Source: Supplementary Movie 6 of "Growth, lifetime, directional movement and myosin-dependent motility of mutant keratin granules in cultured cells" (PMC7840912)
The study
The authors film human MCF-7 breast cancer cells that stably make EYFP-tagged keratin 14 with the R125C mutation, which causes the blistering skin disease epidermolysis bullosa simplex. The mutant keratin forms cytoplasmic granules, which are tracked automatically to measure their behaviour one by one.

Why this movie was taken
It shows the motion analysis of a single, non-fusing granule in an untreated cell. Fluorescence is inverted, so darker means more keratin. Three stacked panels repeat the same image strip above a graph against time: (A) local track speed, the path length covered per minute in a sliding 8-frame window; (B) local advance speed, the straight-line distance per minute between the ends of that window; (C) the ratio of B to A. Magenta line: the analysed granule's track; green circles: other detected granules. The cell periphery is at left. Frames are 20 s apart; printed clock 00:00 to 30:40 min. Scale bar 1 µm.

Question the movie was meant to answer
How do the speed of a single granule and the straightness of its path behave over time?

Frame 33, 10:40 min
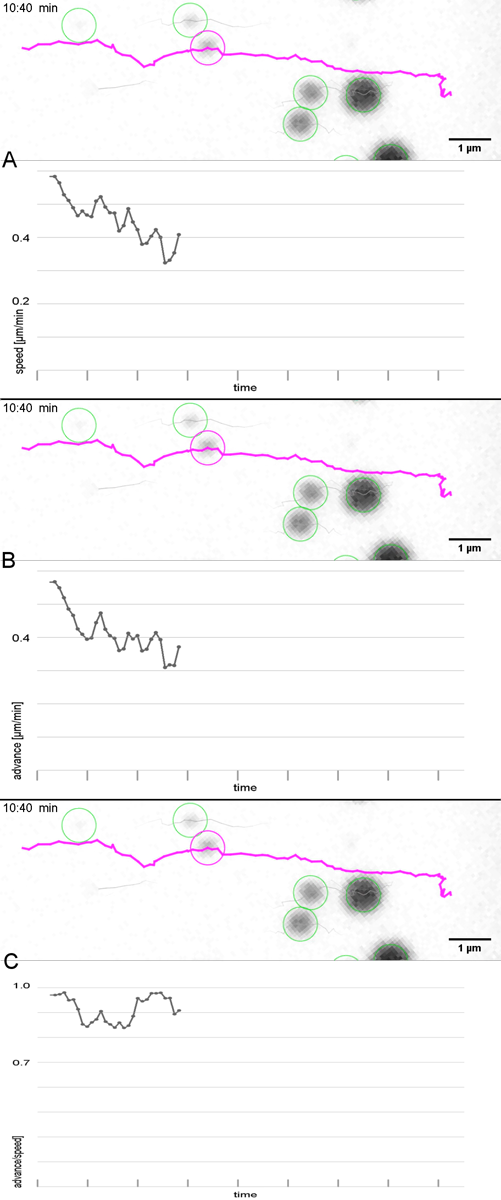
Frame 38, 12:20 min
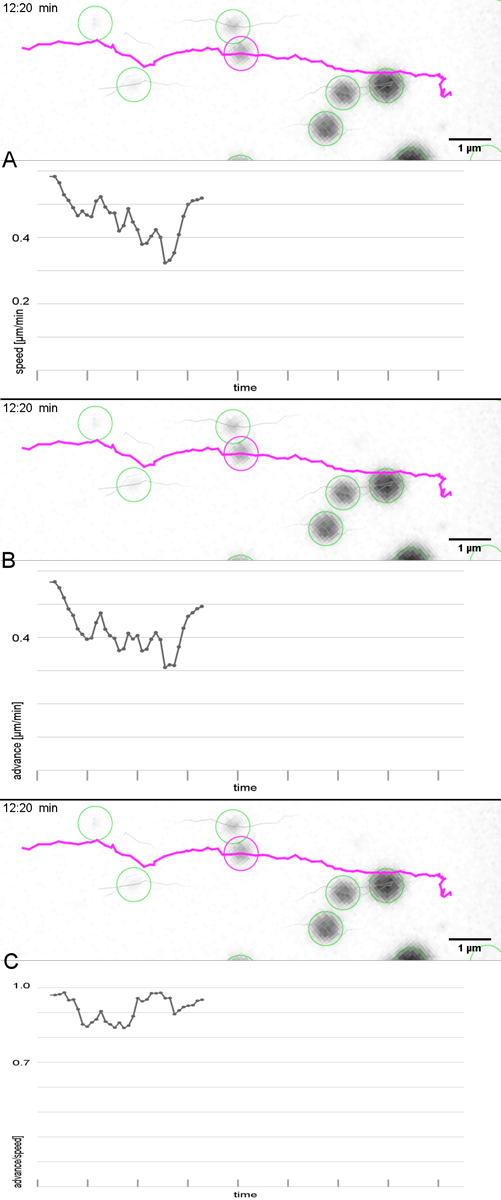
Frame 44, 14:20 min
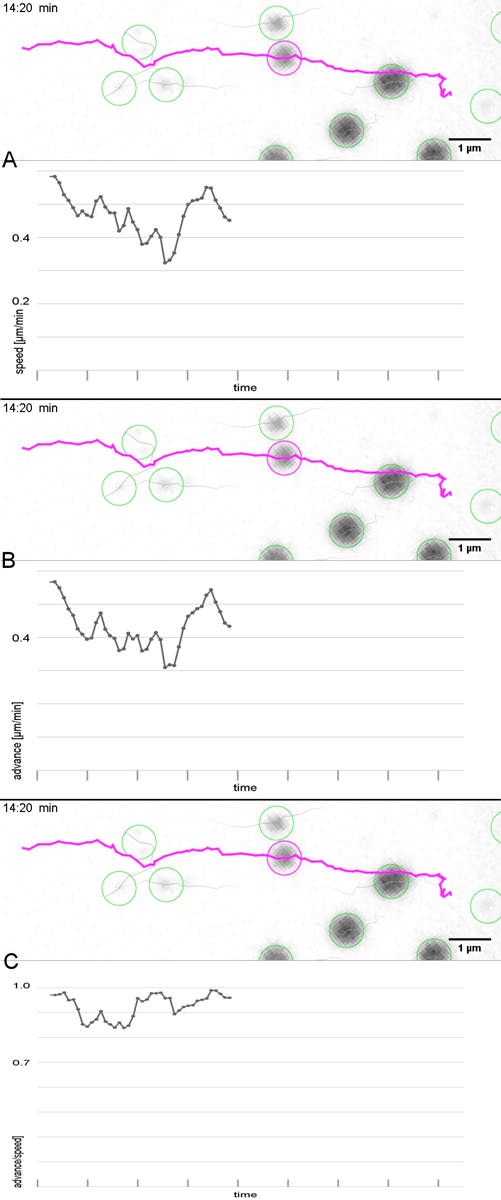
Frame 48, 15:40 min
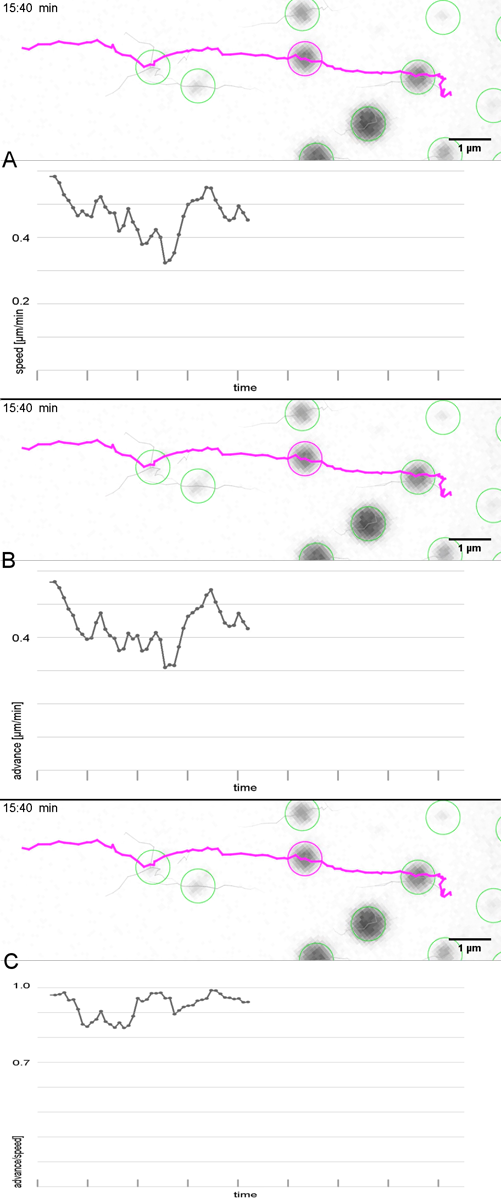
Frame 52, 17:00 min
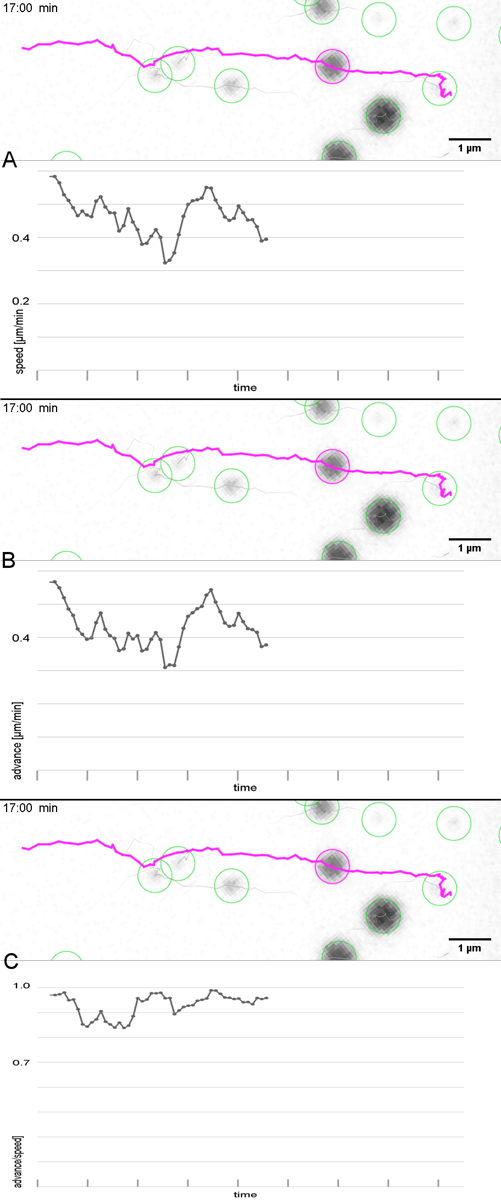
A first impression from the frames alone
Two granules that travel side by side meet opposite fates at nearly the same depth. Seen: the companion keeps roughly the same pace as the analysed granule from about 09:20. Followed onward, it appears to become the very dense granule beside the route, which is still dense and fusing at 27:40 and present at 30:40. The analysed granule reaches a similar depth about 1–2 µm to its side, then loses its keratin and is gone after 30:00. A second detection overlaps the companion at about 16:20–17:00, so the companion may have gained mass by fusion. Inference: arriving in this zone does not doom a granule. Size or fusion history may set survival, or the environment may change over about a micrometre. The pair works as a natural comparison with matched transport.

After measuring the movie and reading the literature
Fused keratin clump outlasts its unfused neighbour
Two keratin clumps travel side by side into a cell; the one that swallows other clumps is still dense when the film stops while the lone one has dissolved, but other dense clumps, one of them also fused, dissolve at the same depth, so what is seen is a later ending, not a proven different fate.

What could not be tested comes first: the companion's final fate. I could not find this strip in the whole-cell movies, so nothing is known of it after 30:40.

The observation is right, for one pair. A faint granule travels beside the analysed one and becomes the very dense body at the upper edge; tracking forward and backward gives the same object. The two start nearly equal (381 and 440 display units) and reach the same depth together. The companion absorbs a neighbour around 17:20-19:00, doubling its mass, and another around 27:00-28:20. The analysed granule, which never fuses, peaks near 24:00 and is nearly gone by 30:00, while the companion is still dense.

"Opposite fates" goes further than the film. Two other dense granules in the strip were followed to their end and 2 of 2 dissolved: A, a fusion product reaching 5026 units against the analysed granule's 3079, and B, reaching 4155. All three vanish within 0.4 µm of one depth. They were not in the companion's own lane, so a sideways difference in environment is untested, and the companion grew heavier than any of them.

One quadrant of Movie 2, one cell, gives wider counts. Of 69 granules seen to dissolve, 33 had absorbed a partner. Heavier granules lived longer (0.57, n=68), partly because longer life allows more growth. In matched neighbour pairs that both dissolved, the heavier ended later in 9 of 11 (p=0.065); the more fused ended later in 5 of 7. Of 14 heavier partners that outlasted a neighbour, 5 later dissolved, 8 merged or were lost and 1 was cut off.

Some measurements lean the reader's way. Heavier granules peaked deeper (-0.32, p=0.008), ended deeper by one size measure (-0.30, p=0.013) but not another (-0.17, p=0.16), and fused dissolvers ended about 0.6 µm deeper. Only 7 of the 45 heaviest tracks were seen dissolving, most of the rest merging or being lost. So size or fusion may postpone the ending and shift it inward; escape was not shown.

The paper already reports the main point: fusing granules live 25.8 min against 18.5, and disappearance occupies an inner band. It does not discuss this pair or relate size to depth.

Seen: fusion, mass gain, later ending. Untested: cause. The pair is a good illustration of a published trend, cut off early; true size-dependent escape stays at about 8%.

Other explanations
1) Size or fusion above a threshold gives true escape from dissolution: about 8%. For: the companion grew heavier than every dissolving granule measured in the strip, and most of the heaviest Movie 2 tracks have no seen dissolution (38 of 45). Against: fused and large granules do dissolve. Not excluded above display saturation. 2) Local or changing environment over about 1 µm: about 14%. For: later-peaking granules in the strip peaked deeper (x=347 at 09:20, 381 at 17:00, about 420-441 near 24:00), n=3. Not tested: A and B dissolved in or near the analysed granule's lane, about 1.9 and 2.8 µm from the companion's lane, so the companion's own lane was not sampled. 3) Tracking error, the dense body not being the companion: under 3%. 4) Focus or bleaching: under 3%; neighbours in the same frames keep growing while the analysed granule fades.

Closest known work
Nearest: PMC7840912 (opened, source). Same: fusing granules live longer and disappear in an inner zone. Left as new: only the matched-neighbour view and the slight depth shift, both from one cell and weak. PMC7177522 (opened in passages): K14 R125P live cells and model in which particles move inward and disassemble to soluble keratin; no single-granule fusion or size dependence in those passages. PMC8714116 and PMC4379186: search openings only.

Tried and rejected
Locating the strip in Movies 1 and 2: template matching with flips, rotations, time lags and polar unwrapping gave weak, inconsistent scores; a check ran out of time. The exact-crop check scored 1.0 but is an easy control without rescaling or overlays, so failure does not show that the strip is from another cell. The intensity-jump count of fusions was noise-dominated, median 8 per track, and unused. A check also gave a tally of 23 pairs in which a partner over 1.3 times heavier was still present in 18 when the lighter dissolved, merged or lost earlier in 5, and dissolved first in 0; I do not rely on it, because pair selection was one-sided and the two-sided list holds 2 of 9 such pairs in which the heavier ended first.

